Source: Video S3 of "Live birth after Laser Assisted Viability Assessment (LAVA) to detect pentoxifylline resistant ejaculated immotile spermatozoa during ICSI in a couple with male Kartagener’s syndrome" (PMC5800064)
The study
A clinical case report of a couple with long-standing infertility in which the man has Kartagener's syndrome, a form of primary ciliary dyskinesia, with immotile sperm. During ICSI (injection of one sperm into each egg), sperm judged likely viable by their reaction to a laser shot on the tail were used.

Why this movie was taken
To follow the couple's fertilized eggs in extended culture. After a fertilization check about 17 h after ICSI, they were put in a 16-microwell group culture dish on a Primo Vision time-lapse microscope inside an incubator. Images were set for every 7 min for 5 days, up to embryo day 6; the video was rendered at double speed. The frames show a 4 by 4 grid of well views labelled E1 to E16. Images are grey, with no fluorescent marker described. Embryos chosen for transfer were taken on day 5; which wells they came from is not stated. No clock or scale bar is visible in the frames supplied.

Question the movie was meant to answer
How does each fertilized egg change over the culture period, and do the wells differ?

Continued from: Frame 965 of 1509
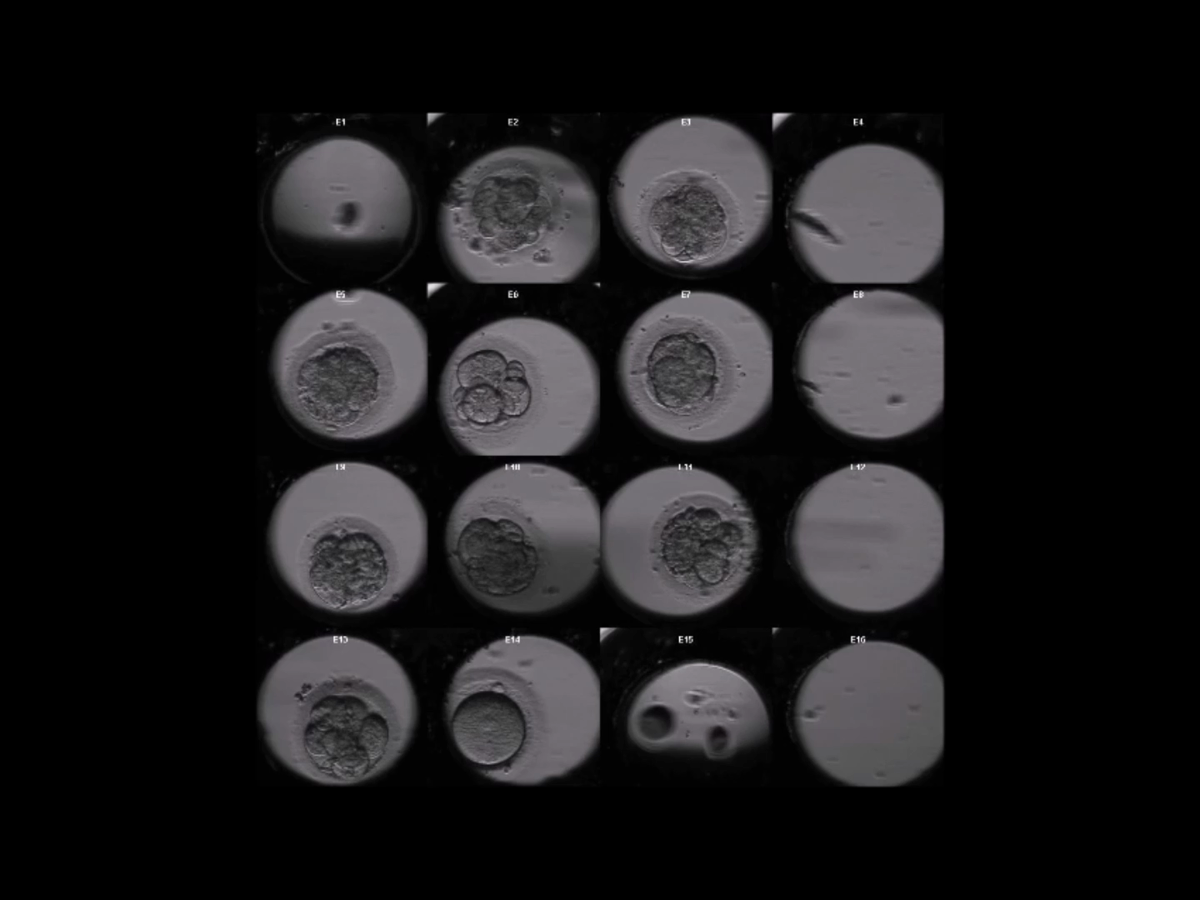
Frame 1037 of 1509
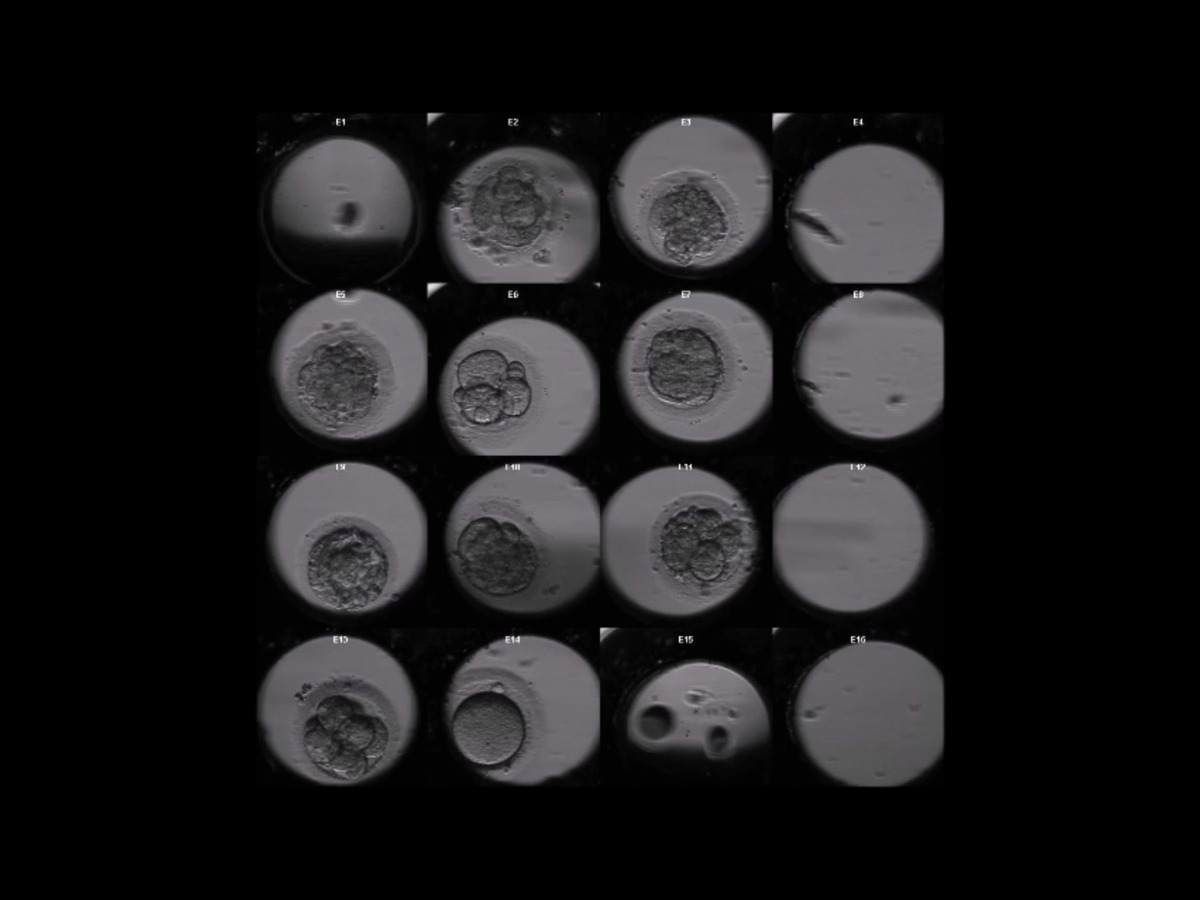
E9 begins to cavitate, the first embryo to do so. After staying rounded and compact, it opens pale angular spaces between its cells and swells slightly behind a smoother rim. Fluid pockets between sealed outer cells would look like this; vacuoles remain possible until the spaces merge.

E7 remains compacted but is reshaping, as the morula prepares for an inside-outside split between inner cell mass and trophectoderm. Its narrow oval broadens into a rounder, squarer mass; small cells bulge along one margin midway and are then largely drawn back in. Division of outer cells followed by re-compaction would fit, as would the return of an excluded cell. Its curved inner border fades, but no clear fluid-filled space appears, so a blastocoel is not yet evident.

E5 loosens late, its edge becoming irregular and rounded cells showing again, so compaction there was weaker or more reversible than I suggested, perhaps interrupted by mitosis. E2 likewise shows a rounded cell within its mass, leaving partial compaction unproven.

E13 resolves into more numerous rounded cells where its large right-hand cell had been, supporting recent division. E3 shrinks and crumples, probably degenerating. E11 stays open, E10 and E6 barely change, and E14 remains undivided.

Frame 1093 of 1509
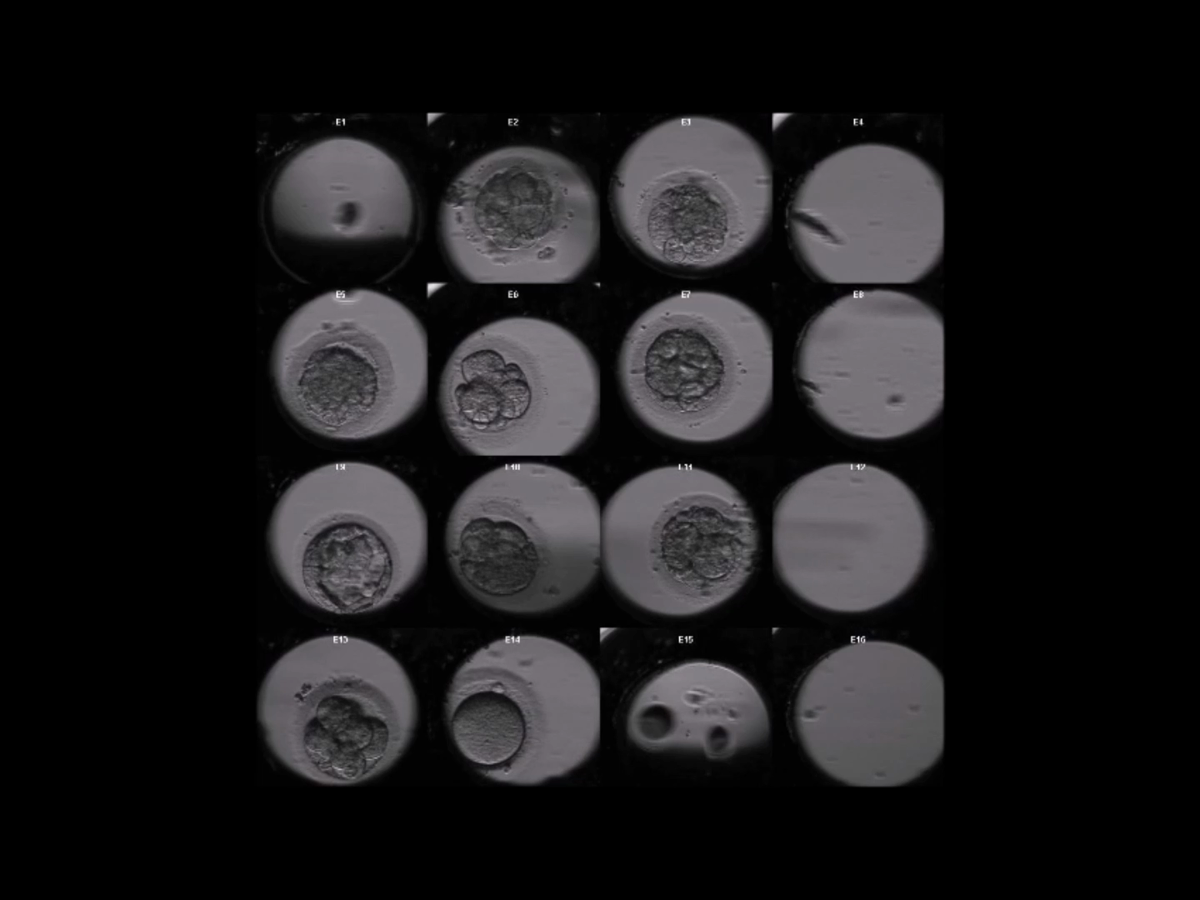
Fluid accumulation, the step that turns a compacted morula into a blastocyst, now spreads. E9 leads: its spaces merge into a clear interior around angular cell material, and it swells behind a thin, smooth rim, gaining roughly a third in volume. This sustained expansion needs a sealed outer layer; its chromosome content and inner cell mass remain unknown.

In E7, pale spaces open between the cells midway through the interval, then brighten and widen. In other mammalian embryos, Na,K-ATPase in the outer cells drives ions and water inward, while tight junctions retain the fluid as small pockets merge. E7's pockets fit that early stage, though vacuoles would look similar.

E5 draws back into a rounder mass, so its loosening was temporary. E11's projecting cells flatten and their borders fade, suggesting late compaction. E3 rounds out again, weakening my reading of degeneration. E2 stays round but visibly cellular, E13's upper cell becomes lobed, and E6 only changes shape. E10 changes little, and E14 remains undivided.

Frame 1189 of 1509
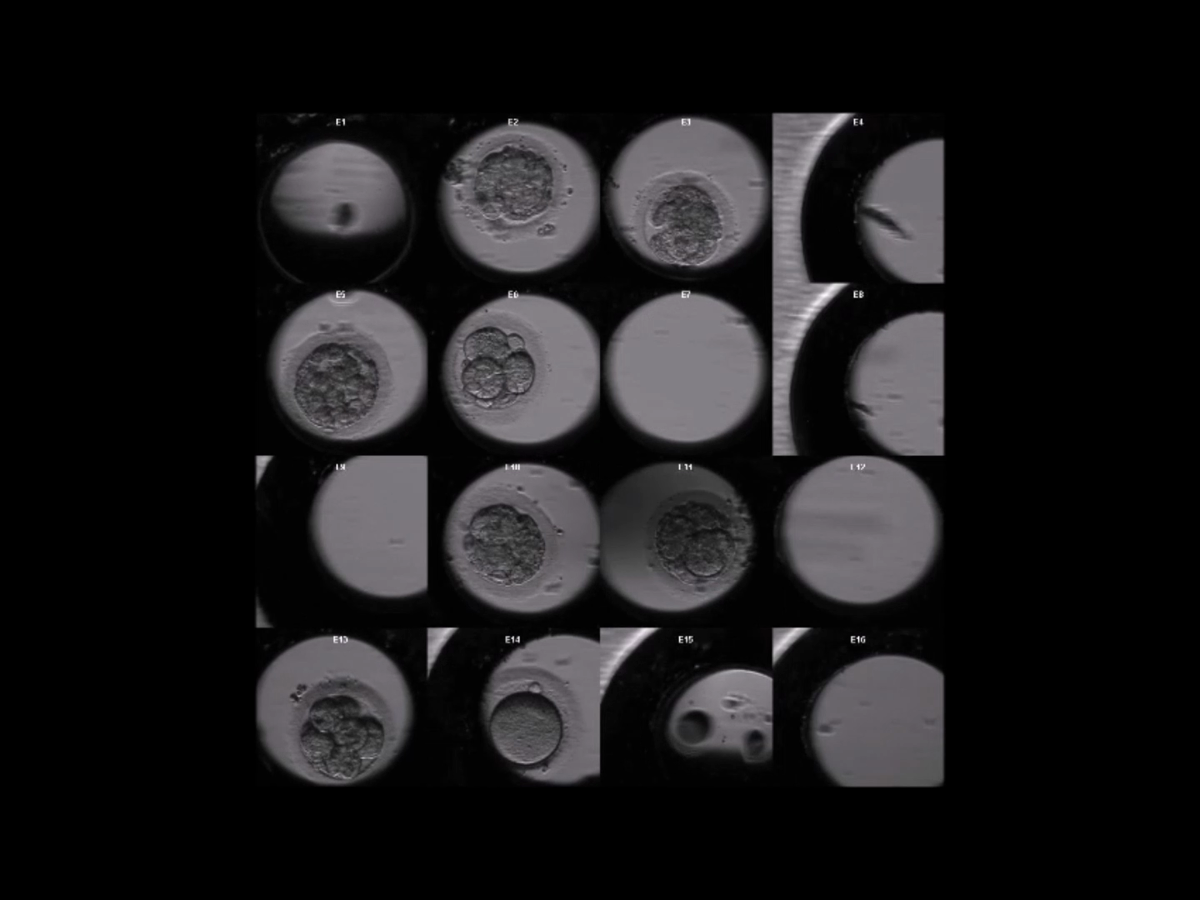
E9 becomes an expanded blastocyst before leaving its well. Its cavity enlarges until the embryo has more than doubled in volume behind a thinning rim, as expected if a sealed trophectoderm keeps pumping fluid in, and a compact clump of cells settles against one side, probably the inner cell mass. It contracts a little in its last frames. So despite heavy fragmentation, E9 has made both a cavity and two apparent cell groups, though its chromosomes remain unknown. E7 follows more slowly: its pale spaces widen, briefly narrow, then spread as the embryo swells and its outline smooths, supporting a blastocoel over vacuoles. Both wells are then empty and several views have shifted, so the embryos were removed, probably for the day 5 transfer.

E5 starts to cavitate but does not hold the fluid: pale patches open between its cells near frame 1147, the embryo shrinks and darkens near frame 1165, and patches reopen more faintly. That contraction coincides with a shift of several views, so handling may have triggered it, or its outer seal was still weak.

E2 becomes a finely scalloped, compacted mass excluding a small cell, and E10's distinct cells merge late into a similar mass. E11 regains large rounded cells, so its late compaction was incomplete or reversible. E3 draws in on one side; E13 and E6 mainly rearrange, and E14 stays undivided.

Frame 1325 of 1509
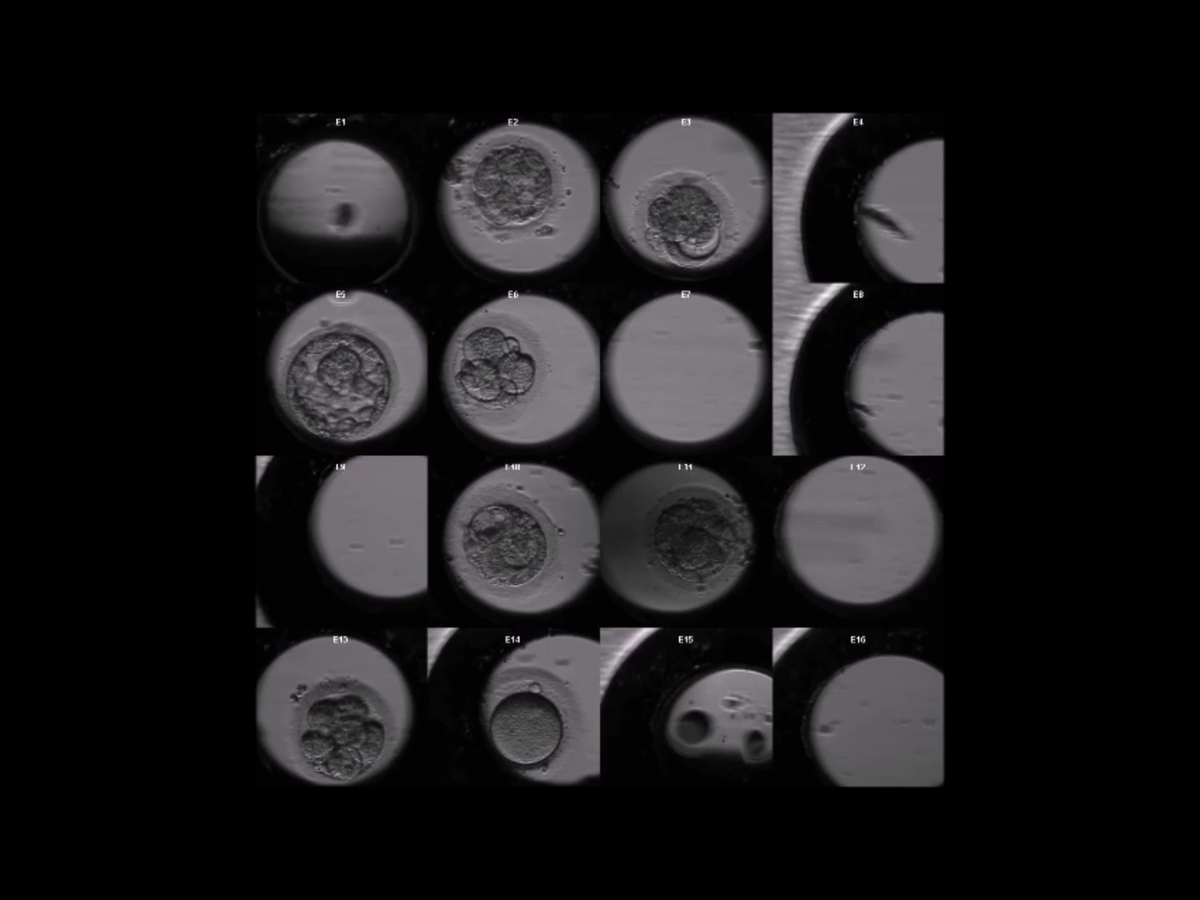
E5 becomes an expanded blastocyst, confirming early cavitation. Its pale patches give way to one broad cavity as the embryo swells steadily for most of the interval, to nearly three times its starting volume, and the zona thins around it, so a sealed trophectoderm must be trapping pumped fluid. Flattened cells line the wall, while a clump gathers into a tight ball, probably the inner cell mass sorting by adhesion. Late on, E5 quickly loses about a quarter of its volume, perhaps through a leak between outer cells; in other human blastocysts such contractions are usually followed by re-expansion, and their mechanism is unclear (PMC10546075).

E2 draws its excluded cell into a smoother outline, and pale spaces appear within the mass, probably early cavitation. E10 opens similar spaces later, though vacuoles remain possible. E11's large rounded cell loses its border late, suggesting renewed compaction.

E3 condenses away from a smooth, clear body beside it, perhaps a swollen cell or vacuole rather than a blastocoel. E13 keeps separate, shifting cells, E6 only rearranges small bodies, and E14 remains undivided, so these three still look stalled.

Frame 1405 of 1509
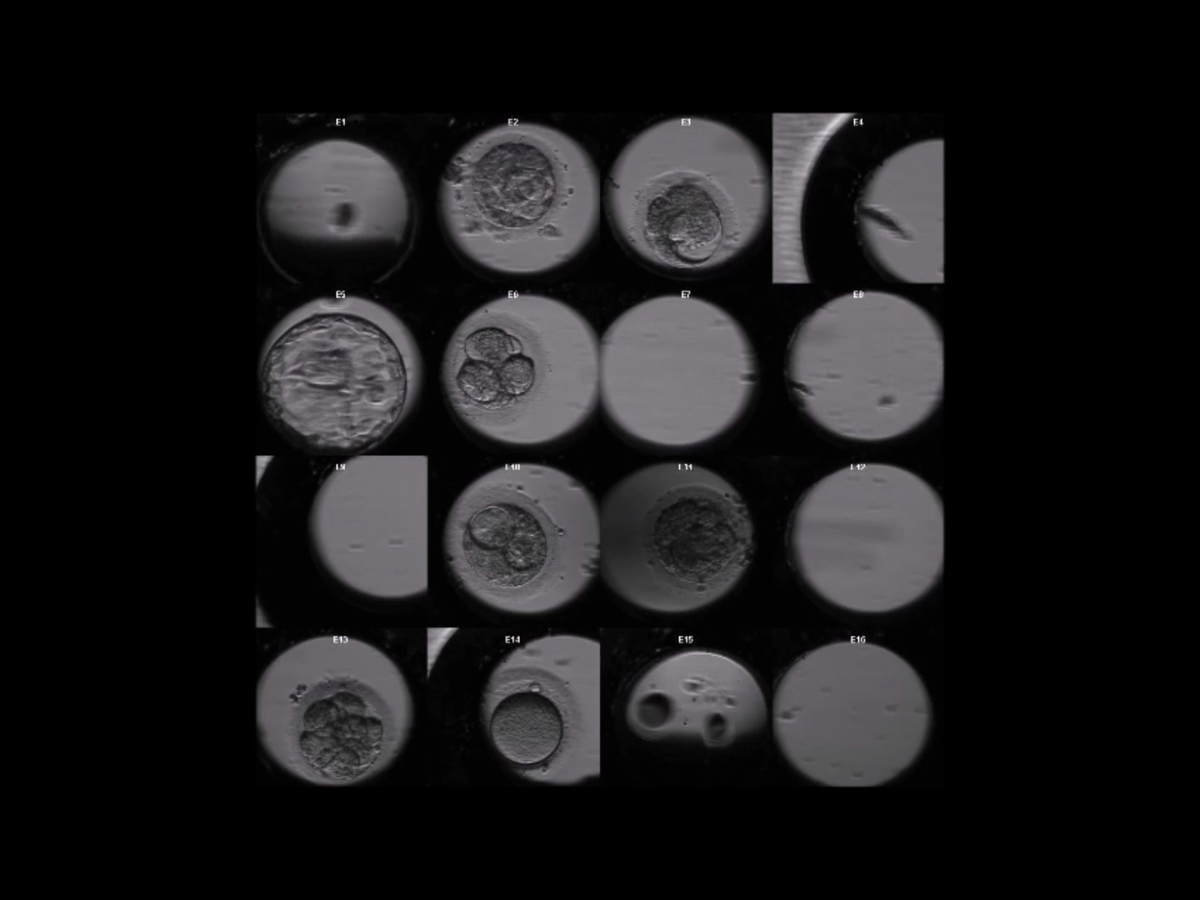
E5 recovers from its partial contraction and expands strongly, so any leak was temporary and its trophectoderm still pumps and holds fluid. Its diameter grows by roughly 40%, nearly tripling its volume, as its cells stretch and the zona thins until it is no longer distinct. The probable inner cell mass stays a tight ball for most of the interval, then looks flatter and less clear, through spreading or a focus change. No cells are seen hatching.

E2 enlarges modestly as curved, pale compartments spread among its cells, strengthening the case for early cavitation. E10 instead forms a smooth, rounded compartment and a second round profile without swelling overall, so large vacuoles or rounded cells are as likely as a blastocoel. E3's clear body enlarges and turns granular, favouring a swollen cell over a vacuole.

E13 breaks late into smaller, more crowded profiles, possibly by division, so calling it stalled was premature. E11 stays compact, E6 keeps three large cells, and E14 remains undivided.

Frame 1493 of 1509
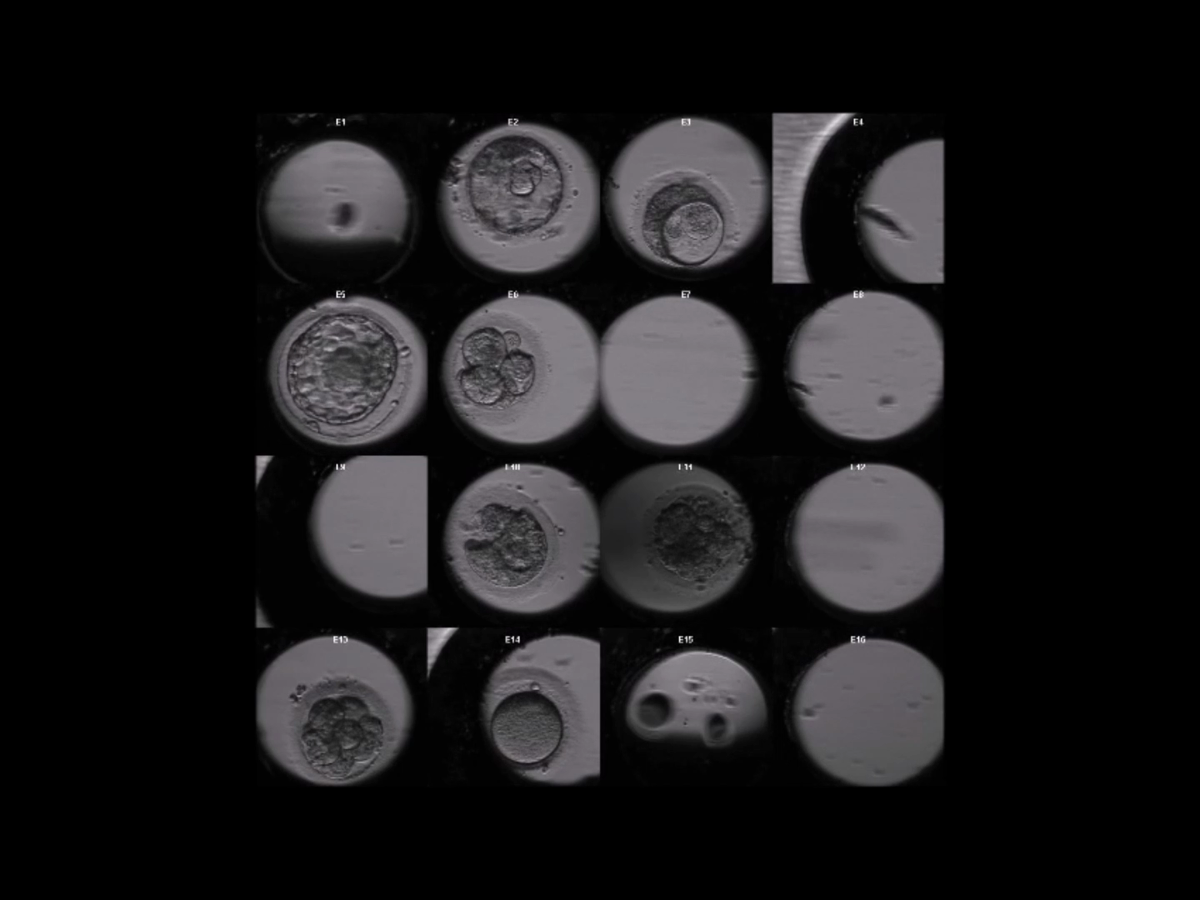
E5's blastocyst leaks, recovers, collapses and is already refilling, as its trophectoderm alternately loses and regains its seal. It first loses about half its volume near frame 1417. Two faint, clear round bodies then lie just outside the zona, perhaps blebs pushed through a small opening, although debris is possible. E5 re-expands until it nearly fills its well, then between two neighbouring sampled frames, near 1482, drops to roughly a fifth of that volume as a small, crumpled embryo inside a wide gap. Cell junctions probably gave way under pressure or during division, but the cause is not visible. The stretched zona reappears as a thin ring with the embryo inside it and small bodies on or near it, so this is collapse, not hatching. Within about ten frames the embryo has regained roughly half again its collapsed volume, so the wall has resealed.

E2 dips briefly, then opens a broad cavity behind a thin rim, confirming cavitation. The small rounded body within may be a poor inner cell mass or a vacuolated cell.

E10's rounded compartment enlarges, then vanishes, leaving a notched mass. That loss favours a fluid space over a rounded cell. E3's clear body now holds clumped granules, consistent with a swollen, degenerating cell. E13 regains rounded cells, weakening the case for division, and E11's edge becomes lobed. E6 gains only a rounder clear bleb, and E14 remains undivided.

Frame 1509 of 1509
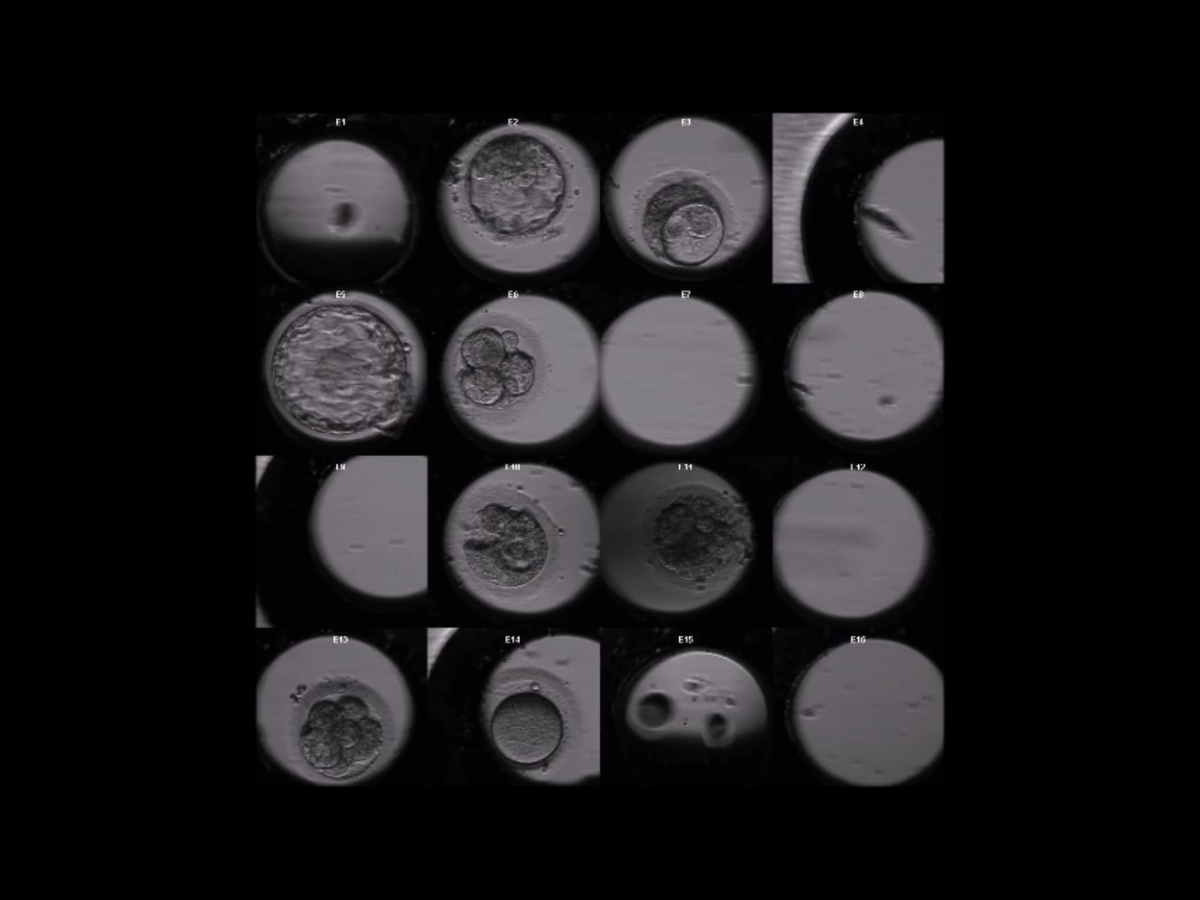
E5's blastocyst keeps refilling after its collapse, so its outer cells have resealed and resumed pumping. The embryo expands steadily, roughly doubling in volume again and closing the gap beneath its zona. Late on, irregular material bulges past its smooth outline on one side. This may be trophectoderm starting to herniate through a zona breach, but a fold or adhering debris is possible, and no clear hatching is seen.

E2's cavity widens slightly as its rounded body loses its outline. Denser cells now lie together against one side, a better inner cell mass candidate than that body. E10 keeps its notch, with smooth granular material below it and no clear refilling. E3's granules only shift, E13's cells rearrange, E11 and E6 change little, and E14 ends as one cell.

The wells therefore end very differently: E5, E9 and E2 formed blastocysts and E7 was cavitating when removed, so immotile sperm did not prevent blastocyst formation. The movie cannot show why the others fell behind.

